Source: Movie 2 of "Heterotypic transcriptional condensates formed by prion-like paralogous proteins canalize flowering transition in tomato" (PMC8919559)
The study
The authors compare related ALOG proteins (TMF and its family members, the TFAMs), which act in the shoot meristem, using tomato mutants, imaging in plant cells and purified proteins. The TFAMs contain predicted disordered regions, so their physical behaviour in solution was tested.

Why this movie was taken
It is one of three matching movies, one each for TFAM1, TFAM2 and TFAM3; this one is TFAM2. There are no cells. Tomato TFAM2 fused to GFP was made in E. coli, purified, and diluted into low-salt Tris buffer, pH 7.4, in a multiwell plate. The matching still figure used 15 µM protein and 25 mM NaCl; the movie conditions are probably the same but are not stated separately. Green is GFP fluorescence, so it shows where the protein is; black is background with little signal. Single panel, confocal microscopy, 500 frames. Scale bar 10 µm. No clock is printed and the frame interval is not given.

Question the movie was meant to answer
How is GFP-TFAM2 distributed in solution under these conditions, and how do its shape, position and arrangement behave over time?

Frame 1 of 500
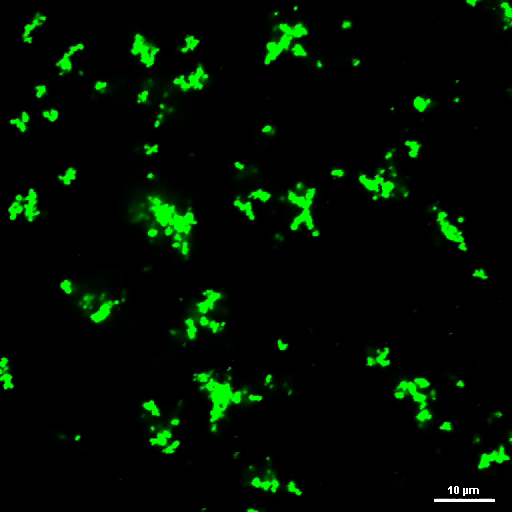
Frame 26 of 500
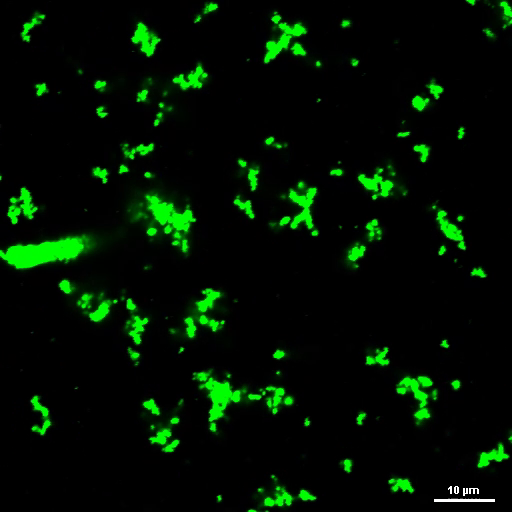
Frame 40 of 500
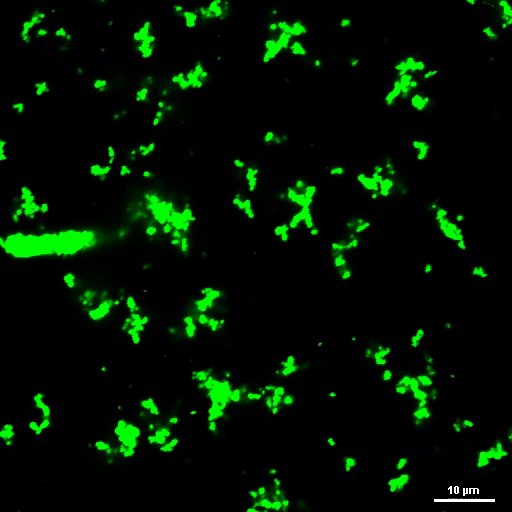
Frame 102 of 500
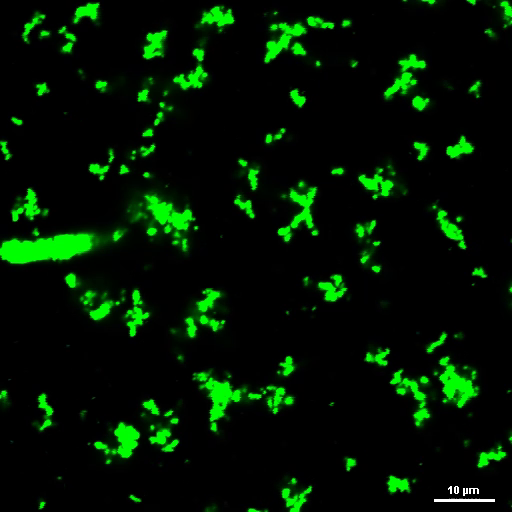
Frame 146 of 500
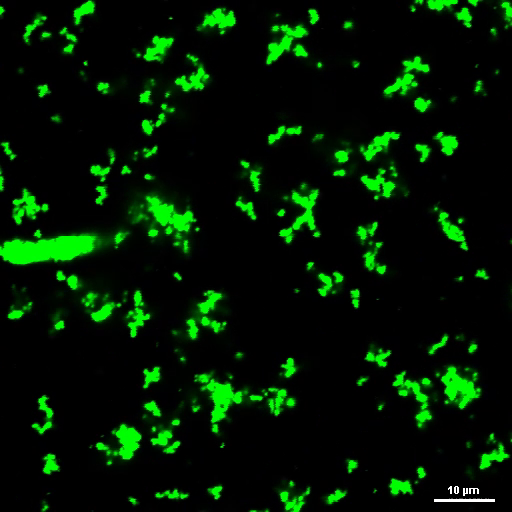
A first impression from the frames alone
Landed assemblies seem to rock for a time and then lock, each at its own moment. Seen: the cluster just above the long mass changes outline in nearly every sampled frame until about frame 102, then keeps one broad, holed outline from about frame 115 to the end. The forked cluster loses and regains its arms between about frames 143 and 209, then keeps them. The armed cluster fades and returns until about frame 286, then stays sharp from about frame 300. The two-lobed assembly swings until about frame 300, then keeps both lobes from about frame 310. Loose pieces such as the hooked and knobbly masses still move after frame 400, which argues against a general end to flow. Inference: contacts with glass or neighbours may multiply or strengthen with time, so adhesion would age even though shape does not relax. The notes describe the rocking but not this repeated one-way stop.

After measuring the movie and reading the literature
Landed protein clumps wobble, then settle at different times
Branched clumps of the tomato protein TFAM2 that come to rest in the imaged plane first wobble and then settle, abruptly or gradually, each at a different time and seldom start again in the frames available; further sticking contacts are the likely but untested cause.

The cause is untested: this movie has no z-stack, flow, force or coated-surface control, so nobody has seen what the clumps grip. What is seen is that landed, branched TFAM2 clumps fluctuate and then become steady at different times.

After removing a 3-4 px lateral wander, all four clumps named by the first reader behave this way. The lattice settles near frame 118 and the forked clump near 190, as the reader judged; the armed one (326-333) and the two-lobed one (333-349) settle later than stated. The lattice keeps some residual change until about 400, partly from an arriving neighbour. Across the field, fluctuation stepped down in 51 of 53 fitted clumps that landed during the movie, and up in 2; 8 of 57 had not locked by frame 480.

Clumps chosen from the last frames must show a last change, so I also followed small tiles forward in time. Mobile tiles became quiet in 102 of 564 windows; quiet tiles became mobile in 46 of 7,266. In 42 of those 46 the old bright pixels largely stayed. Most quiet tiles never moved in view, however, so the figure is not a pure test of clumps that had rocked.

Before settling, part of the outline is already steady while other parts dim and return in place, which suggests a rigid body tilting through the optical section. The locking rate shows no clear trend with age (49 events, wide intervals), and a step beats linear or log-age decline in 40 of 53, though with an extra free parameter. Against sudden capture, only 12 of 33 transitions are sharp and 14 of 33 are slow; fluctuation already declines before the step in 23 of 28. Further contacts, added in one or several steps, are therefore my best explanation, at 0.65; gradual strengthening remains a serious rival. Lateral drift does not explain the timing, but axial focus was not measured.

The second TFAM2 movie repeats the pattern in 42 landing objects, 4 unsettled at the end. The TFAM1 movie starts settled, and round TFAM3 droplets cannot show rocking.

The source passages and Fig. 4 describe stability and fusion, not settling; Fig. S3C was not viewed. Confined motion with multi-contact irreversible adhesion is known for bacteria on glass, and surface anchors are known to stop condensate rotation. What remains is a measured new example, and a caution that a clump's stillness may reflect attachment rather than a property of TFAM2.

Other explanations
1) Gradual strengthening of existing contacts (ageing in the strict sense) as the main cause: about 0.2. For: pre-step decline 23 of 28, wide transitions 14 of 33. Against: no clear trend of locking rate with age; 12 of 33 sharp. Multiple contacts and strengthening cannot be separated here.
2) Lateral drift or one general change: about 0.03. Against: asynchronous times; drift speed 0.0286 at steps versus 0.0288 px/frame overall. For: 64% of 33 steps fall in one drift direction versus 49% of frames, not tested formally; axial focus not measured.
3) Selection by final shape: certain for dwell times and landing-aligned curves; about 0.05 as the whole explanation, because the forward tile test is also asymmetric. That test is itself diluted by tiles that never moved.
4) Wedging by arriving neighbours: about 0.05 as the usual cause. The surrounding ring gained >15 px in 0 of 29, but contact within 4 px or below the plane would be missed, and a piece did arrive at the armed clump's arm tip before it steadied.
5) Area gain as added material rather than tipping flat: not separable in the 14 of 29 that grew.

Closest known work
Nearest, opened (passages): PMC5491521, bacteria on glass with confined Brownian vibration and irreversible adhesion through several reversible tethers that never all detach. Same: residual motion after attachment, irreversibility through many contacts. Differs: nanometre vibration of cocci; per-particle settling times not given in the passages read.
Opened (passages): PMC11145189, condensates rotate and move freely on Pluronic-coated glass and are arrested by sparse engineered anchors. Same: surface attachment stops rotation. Differs: no spontaneous rocking-to-settling in the passages read.
Opened (passages): PMC13507399, HPV16 almost immobile on heparin through multivalent bonds; same principle, other object.
Not opened (abstracts only): PMC10586374 (wetting of slides by macromolecular droplets), PMC7360371 (arrested clusters).
Left as new: only the measured settling of branched TFAM2 aggregates in two movies.

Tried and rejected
Global stop (rejected). Size dependence of dwell (none, r = 0.07). Ring gain as trigger (0 of 29). A strict single abrupt lock for every clump (rejected: sharp in 12 of 33). The first rectangle for the armed clump was misplaced. Real-time calibration from Fig. 4I was not attempted, so times are in frames. The wobbling-bacteria search was refused. Not run, for lack of calls: reversal rate for previously rocking tiles only, simulation of log-age decline, axial focus estimate, viewing Fig. S3C.

